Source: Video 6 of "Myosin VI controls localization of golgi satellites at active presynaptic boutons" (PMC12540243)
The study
The authors film Golgi satellites (GS, small Golgi-related organelles) in cultured rat hippocampal neurons, and test where they occur in axons, how they move and what influences their positioning.

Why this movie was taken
It is the drug-treated half of a pair testing the role of F-actin; the other half is a DMSO solvent control. Neurons (DIV 16-17) were incubated with 5 µM latrunculin A, which depolymerises F-actin, for 30 min before filming. The file number and the 3 min length point to the latrunculin movie, but the control has the same colours and timing and the paper's video numbering is inconsistent, so the treatment is not fully certain. Green: GS, labelled with St3gal5-GFP. Red: endogenous actin, tagged with TagRFP by CRISPR/Cas9 knock-in. Single panel, live confocal imaging of a single focal plane, 2 frames per second for 3 min; printed clock 00:00 to 03:00 (min:s). Scale bar 5 µm.

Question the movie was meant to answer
How do GS behave along the axon after latrunculin A treatment, in terms of movement, direction, speed and pausing?

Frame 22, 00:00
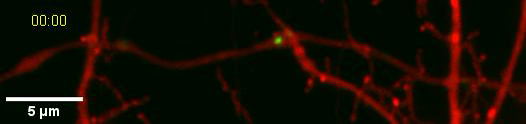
Golgi satellites are small Golgi-related compartments that carry glycosylation enzymes, here marked by the sialyltransferase St3gal5-GFP, and they probably let a neuron modify membrane proteins far from the soma. In axons, kinesins and dynein typically haul such organelles along microtubules in opposite directions. F-actin can interrupt these runs: in dendrites, actin patches block lysosomes and myosin Va tethers them, and latrunculin raises their mobility (PMC6669925). If actin also holds satellites in axons, the drug, named on this movie's title card, should shorten pauses or free stationary ones.

The axon is probably the thin, smooth process of varying calibre running across the field, crossing thicker dendrites that bear spine-like protrusions. One compact, bright satellite sits in it just before a dendrite, and a second, dim signal lies on that crossing itself, so it could belong to either process. A third, fainter one lies in a slight axonal swelling beside another crossing neurite. Such contact sites could be synapses, but no synaptic marker shows this.

Actin still concentrates in puncta and protrusions. TagRFP-actin reports monomers as well as filaments, and in dendrites 30 min in 5 µM latrunculin A removes most but not all actin patches (PMC6669925), so this frame cannot confirm depolymerisation. Motion is not yet known, and without the soma in view, neither is which way is anterograde.

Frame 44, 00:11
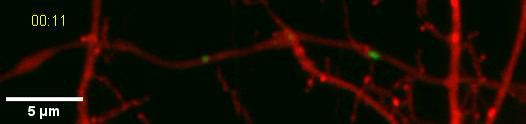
Both axonal Golgi satellites have now left their contact sites and run the same way along the axon, away from the swelling and past the dendrite. The bright one holds nearly still for about 3 s, creeps into the crossing by 00:05, then passes the dendrite and speeds up to roughly 1.2-1.4 µm/s, covering about 6 µm. The fainter signal does prove to be a satellite: it leaves the swelling between 00:04 and 00:05, coming into sharper focus, slows until 00:07, then runs at about 1 µm/s.

These speeds fit microtubule motors. Since axonal microtubules generally point plus-end-out, the shared direction suggests the same motor class, kinesin or dynein, though which is unknown. Slow-then-fast starts could mean a weakening tether or motors engaging. Short pauses still occur here, but two departures alone cannot be attributed to latrunculin. The TagRFP-actin image shows no bleaching, drift or flicker from frame to frame, so it is probably a still picture laid under the satellites: it maps where actin lay but cannot show actin changing. The dim signal at the dendrite crossing stays behind, so it is a separate compartment.

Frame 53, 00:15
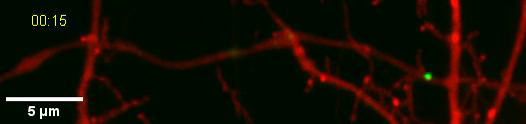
The two satellites now stop behaving alike. The bright one keeps running at about 1.2-1.5 µm/s until it reaches the point where a thin actin-labelled protrusion meets the axon, at 00:13. It then slows to about 0.6 µm/s and nearly halts by 00:15, having covered nearly 4 µm in all and stopping less than 2 µm short of the next thick dendrite. Braking over 1-2 s could mean motors detaching, opposing motors engaging, a microtubule ending, or a local obstacle. The axon shows no obvious actin enrichment at the stopping place, though fine filaments would be missed.

The dim satellite first runs at roughly 1.5 µm/s, then stalls at 00:13, well before the first dendrite crossing, and slips back about 0.8 µm by 00:15. Its signal stays about as bright during the slip as just before it, so this is a real backward movement along the axon and not a loss of focus. It suggests that the satellite carries both motor types, or that it recoiled when its motors let go; the earlier shared direction therefore need not mean a single motor class. Stalling clearly persists here.

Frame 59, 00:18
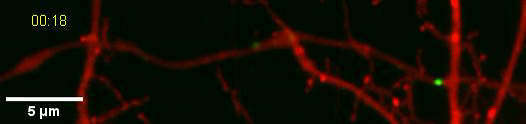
The two satellites swap roles: the dim one resumes its run while the bright one mostly creeps. The dim satellite lingers until 00:17, drifting back by no more than about 0.2 µm, then covers about 1.6 µm in the next 1.5 s, in its original direction toward the dendrite crossing. Its 4-5 s stall was therefore a pause, and regaining about 1 µm/s suggests the same set of motors re-engaged on a microtubule. The earlier slip back was brief, so weak opposing pull or a loosened attachment explains it as well as a true reversal.

The bright satellite did not stop at the protrusion's base. It edges forward at roughly 0.2-0.3 µm/s, jumps about 0.4 µm just before 00:18, then holds about 1 µm short of the dendrite's midline. This stop-and-go probably reflects intermittent motor engagement or local resistance. Neither stalling site shows obvious actin enrichment, so these pauses need not involve an actin patch, although faint filaments would escape detection.

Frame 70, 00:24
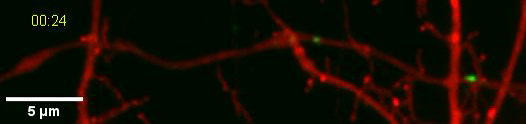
Both Golgi satellites get past a dendrite crossing, each halting or creeping beside it before running on in the original direction. The bright one wavers by about 0.3 µm at 00:19, then creeps at roughly 0.1-0.2 µm/s to the dendrite's edge by 00:23. In the next second it covers about 1.5 µm, across and beyond the dendrite. A jump this abrupt fits motors regaining full engagement on a microtubule, or a local restraint giving way, better than diffusion.

The dim satellite travels to the first dendrite at about 0.7-1 µm/s, hesitates for about half a second where the bright one first rested, then pauses for about 1 s just beyond the dendrite at 00:22-00:23 and resumes at about 1 µm/s. The shared slowing around this crossing hints at a contact site or microtubule discontinuity, but the two longer rests lie more than 1 µm apart, two organelles cannot establish a common site, and their near-simultaneous restarts may be chance.

The faint signal at that crossing remains after the satellite passes, supporting a separate stationary compartment.

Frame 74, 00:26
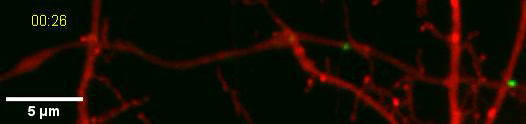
Both Golgi satellites keep running in their original direction, and the bright one now crosses a dendrite without stopping. It slows to about 0.6 µm/s beside a small protrusion at 00:24, then reaches roughly 1.6-1.7 µm/s and is still moving at about 1.3 µm/s as it clears the next dendrite by 00:26. A dendrite crossing is therefore not an obligatory barrier, which weakens the contact-site idea; the earlier halts probably depended on local conditions or chance motor detachment. It looks stretched when fast and compact when slow, so motion during exposure is likelier than tubulation.

The dim satellite covers about 2 µm, peaking near 1.7 µm/s before dropping to 0.5-0.7 µm/s as it nears the junction with a thin neurite. The bright satellite passed this stretch earlier without an obvious stop, so a fixed obstacle seems less likely than variable motor engagement. Continued slowing shows that runs are still interrupted in this axon after latrunculin.

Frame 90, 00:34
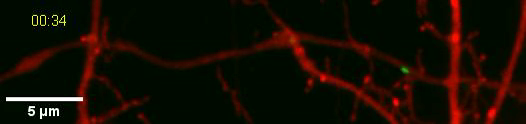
Satellite traffic in this axon now proves to be two-way. The bright Golgi satellite leaves the field between 00:26 and 00:27. At 00:30 a much fainter signal appears beside the thick dendrite and runs the opposite way to both tracked satellites. It meets and passes the dim satellite at about 00:33 and is near the middle dendrite by 00:34, averaging roughly 2.6 µm/s. It is GFP-positive and follows the axon, so it is probably a small or out-of-focus satellite or another carrier of St3gal5, hauled by the opposite motor class.

The dim satellite meanwhile repeats its stop-and-go pattern. It slows to roughly 0.5 µm/s as it reaches the swelling where a thin neurite joins the axon, creeps at about 0.2 µm/s from 00:27 to 00:30, pulls away by 00:31 and then runs at about 1-1.2 µm/s, for about 4 µm in all. Creeping this slowly yet in one direction suggests weakly engaged motors or resistance rather than free diffusion. This swelling has more actin signal than the adjoining axon, so residual filaments could slow the satellite, but greater local volume would look the same, and the bright satellite passed here without an obvious stop.

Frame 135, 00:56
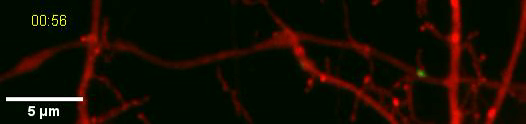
A third Golgi satellite now travels the axon in the same direction as the first two, with fewer and shorter pauses. It enters along the axon at 00:38, slows for about a second in the swelling past the upstream dendrite, where the dim satellite first rested, then runs at about 2 µm/s to 00:49. It halts for about 2 s some 2 µm before the middle dendrite, and from 00:52 runs on at 1.5-2.5 µm/s, reaching the thin protrusion by 00:56. Halting near earlier stalling sites suggests local features that make stopping likelier without forcing it.

The faint opposite-moving carrier continues past the middle dendrite and is lost near the first swelling at 00:37, having covered about 20 µm in 7 s. The dim satellite crosses the thick dendrite, pauses for about 4 s just beyond it until 00:42, then runs out of the field by 00:44.

The compartment resting on the middle dendrite crossing also moves. From 00:36 it leaves the axon's path and creeps nearly 2 µm along the dendrite by 00:44, at about 0.2 µm/s, then stops again. It is therefore probably a dendritic satellite rather than a fixed axonal one.

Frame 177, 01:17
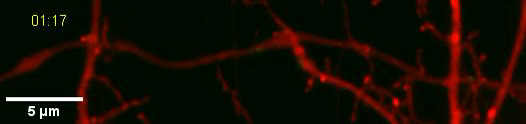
A fourth Golgi satellite now runs along the axon in the same direction, and the third leaves the field. The third hesitates beside the protrusion at about 00:58, then covers over 5 µm at about 1.2-1.5 µm/s and exits at 01:02.

From 00:59 a dim signal rests where the third hesitated, at the edge of the thick dendrite. It was not visible there before, so it may have been left behind by that satellite or have come into focus. It stays about 10 s, steps 2 µm in the same direction across the dendrite at 01:10, and rests again to the end of the interval. Stops of 7-10 s therefore still occur, although for a faint compartment only.

The fourth enters along the axon at 01:04, lingers about a second, then passes the swelling at 01:07 and the upstream dendrite at nearly 2 µm/s. It slows briefly at 01:10-01:11 just past that dendrite and again at 01:14-01:15, and averages roughly 1-1.5 µm/s to 01:17, fading but still moving. Neither the swelling nor the crossing imposes a long stop. Four like-directed satellites suggest that one motor class dominates among the brighter ones, although polarity remains unknown.

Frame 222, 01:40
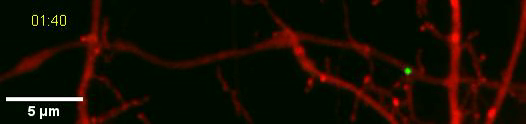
The fourth and a fifth Golgi satellite both run in the established direction. The fourth covers almost 7 µm from 01:17 to 01:21 and about 6 µm to the thick dendrite by 01:25, averaging near 1.7 µm/s with a brief slowing beside the protrusion. It is gone by 01:28, and its earlier fading was therefore a focus change, not a stall. The faint compartment beyond the thick dendrite also moves on, stepping forward after 01:18 and leaving by 01:25.

The fifth enters along the axon at 01:18 and runs at about 2.6 µm/s to the upstream dendrite, where it stands still for about 2 s until 01:22. It then travels at about 1.2 µm/s until 01:32, with a momentary halt past the swelling at 01:25, and speeds up to roughly 1.6 µm/s past the neurite junction. Near the small protrusion it makes two further stops of about a second each, the second at 01:40.

Similar organelles traverse the same stretch with different stops, which favours variation in motor engagement over fixed barriers. In the middle dendrite, the compartment that had left the crossing stays put until 01:38, then starts to move down the dendrite again. Long rests are thus seen in that dendrite while the axon's brighter satellites pause only for seconds.

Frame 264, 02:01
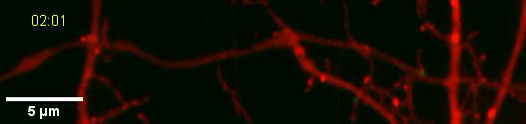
The fifth Golgi satellite resumes within about a second of its stop beside the protrusion. It covers about 5 µm across the thick dendrite by 01:43, speeding up to nearly 2 µm/s, and leaves the field at 01:44-01:45, so motors stayed engaged or re-engaged quickly.

A sixth, much dimmer satellite follows the same way, and it too arrives along the axon. It enters near the upstream swelling by 01:42, passes the upstream dendrite, slows to about 0.5 µm/s just beyond it around 01:45-01:47, then runs past the middle dendrite at about 01:54. It halts for about 2 s at the thin neurite's junction until 01:59, where the first dim satellite had crept, and reaches the protrusion's base by 02:01. Repeated slowing at these two swellings suggests that they make stopping likelier.

The compartment on the middle dendrite glides about 4 µm further down it from 01:38 to 01:49, at roughly 0.4 µm/s, then settles beside a protrusion and shifts by only about 0.3 µm. It is therefore the same organelle that sat on the crossing at the start, alternating long rests with slow moves; a probable dendritic satellite. It is far less mobile than those in the axon, but it is neither new nor permanently anchored.

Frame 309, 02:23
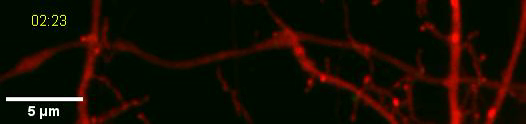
The sixth Golgi satellite keeps going in the shared direction, and axonal traffic then falls nearly silent. From the protrusion's base it crosses the thick dendrite and reaches the next one, about 5.5 µm on, by 02:04, averaging roughly 1.5 µm/s, and leaves the field at about 02:05. Its dimness therefore did not mean weak transport.

No bright satellite follows by 02:23. A very faint signal in the axon between the thin neurite's junction and the protrusion, already there before 02:01, hardly moves until about 02:16, then creeps forward by about 1 µm or more, at no more than a few tenths of a µm/s. If it is a satellite, it makes the longest axonal stop so far, over 15 s, so latrunculin has not abolished long stops. It is close to background, however, and could lie in an adjoining process. The gap suggests that satellites arrive irregularly, though dim or out-of-focus ones would be missed.

The compartment on the middle dendrite stays where it settled. Because it has moved before, this is better read as another long rest than as permanent anchoring.

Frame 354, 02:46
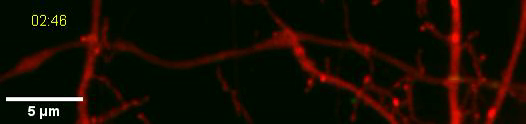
Axonal traffic resumes: a seventh, dim Golgi satellite runs in the shared direction but makes a clear halt. It enters along the axon at 02:28 and covers about 15 µm in 6 s, near 2.5 µm/s, the fastest long run in this direction so far and still plausible for microtubule motors. It then stands still from 02:34 to 02:39, about 2 µm before the middle dendrite, exactly where the third satellite halted and close to where the first dim one stalled. That recurrence favours a local feature, perhaps a contact site or microtubule discontinuity, that catches some satellites while others pass. No strong actin enrichment marks the place.

The seventh restarts abruptly, pauses for about a second and a half at the dendrite itself, then runs at roughly 2.3 µm/s and crosses the thick dendrite by 02:46. A fainter signal already waiting beyond that dendrite from 02:42 is a separate compartment. Between 02:37 and 02:41 another faint signal appears to run the opposite way for about 5 µm, from near the protrusion to the thin neurite's junction; it is close to background, so this second reverse run is tentative. The compartment on the middle dendrite remains nearly stationary.

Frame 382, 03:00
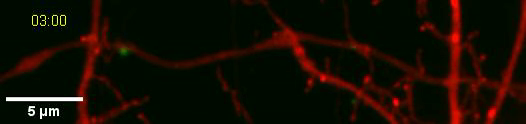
An eighth Golgi satellite arrives along the axon in the shared direction, but ends the movie with a backward step like the one the first dim satellite made. It enters the field by 02:48, passes the axonal swelling at 02:50 and reaches the upstream dendrite at 02:53, averaging about 1.6 µm/s on that last stretch. It lies about 3 µm beyond the dendrite by 02:55, slips back about 0.8 µm by 02:57 and then holds still to 03:00. It also dims and broadens, so it is probably leaving focus, but that alone would not explain the shift along the axon. Opposing motors may have briefly won, or a tether may have recoiled as the dominant motors detached.

It comes to rest in the swelling where the first dim satellite sat and where the third and sixth slowed, so this place probably favours stopping. The satellite at the thick dendrite leaves by 02:48. Between 02:48 and 02:56 a faint signal beyond the protrusion appears to move the opposite way for several µm in steps, again near background.

Overall the brighter satellites show a strong directional bias with pauses of seconds. In the solvent-control movie of this pair, by contrast, several satellites hold the same place for one to three minutes. That fits actin retaining satellites, but it compares only one axon with one.

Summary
Golgi satellites carry glycosylation enzymes such as St3gal5 into neurites, and motors probably haul them along axonal microtubules while local actin may restrain them. At 00:00 two axonal satellites rested near neurite crossings. By 00:11 both were running the same way at about 1-1.4 µm/s. They then alternated runs with halts or creeping of a few seconds, and the dimmer one slipped back about 1 µm at 00:13-00:17. Six more entered along the axon in the same direction (from 00:38, 01:04, 01:18, 01:42, 02:28 and 02:48), typically moving at 1-2 µm/s and up to about 2.5 µm/s. The last slipped back about 0.8 µm and stopped by 02:57. A faint signal ran the opposite way at roughly 3 µm/s from 00:30 to 00:37, passing a satellite, and fainter reverse runs are possible at 02:37 and 02:48. Another compartment left the middle crossing at 00:36, moved slowly down the dendrite, rested to 01:38 and settled about 4 µm further on by 01:49. This fits motor-driven transport with intermittent engagement.

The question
After latrunculin A (named on the title card), the axon's eight tracked satellites are highly mobile and make net progress one way. The shared start (00:00-00:11), stop-and-go motion (00:15-00:34), long runs (00:44-00:49, 01:17-01:25, 02:28-02:34) and halts (00:49-00:51, 02:34-02:39) show this. Their clear standstills last about 1-6 s. Dim axonal signals rest longer (about 10 s from 00:59, over 15 s to 02:16), and faint traffic also runs the other way. Pausing and reversal therefore persist.

In the DMSO movie, many satellites stay put, several for one to three minutes, and those that travel advance at roughly 0.4-0.5 µm/s. The pair thus fits F-actin holding satellites in place, with fewer long stops after the drug. It is only one axon per condition, with many more labelled satellites in the control, so it does not establish the effect. The actin image is virtually identical in every frame, probably a still, so it verifies neither filament loss nor any change during pauses. Axon polarity is unknown.

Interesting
Stopping recurs at a few places. The swelling past the upstream dendrite holds the first dim satellite (00:00) and the last (02:57), and slows others (00:43, 01:45). A point about 2 µm before the middle dendrite stops the third (00:49) and seventh (02:34). The thin neurite's junction slows the first dim satellite (00:27) and the sixth (01:57). These could be presynaptic boutons or microtubule discontinuities. Confidence is moderate, since some satellites pass each site freely. Dwell-time maps with synaptophysin and a microtubule plus-end marker, before and after the drug, would test it.

Brighter satellites go one way, while at least one fainter, faster carrier goes the other. This could mean two carrier classes with different motors; confidence in the 00:30-00:37 run is high, in its identity low. Marking the axon initial segment would give polarity, a second Golgi marker would show whether the fast carrier is a satellite, and acute kinesin or dynein inhibition would identify the motors.

The compartment on the middle dendrite rests for tens of seconds between slow moves of about 0.2-0.4 µm/s, even with latrunculin present. It is probably a dendritic satellite under different control from axonal ones; confidence is moderate for its path and low for its cause. A dendritic marker and longer filming with and without the drug would test this.

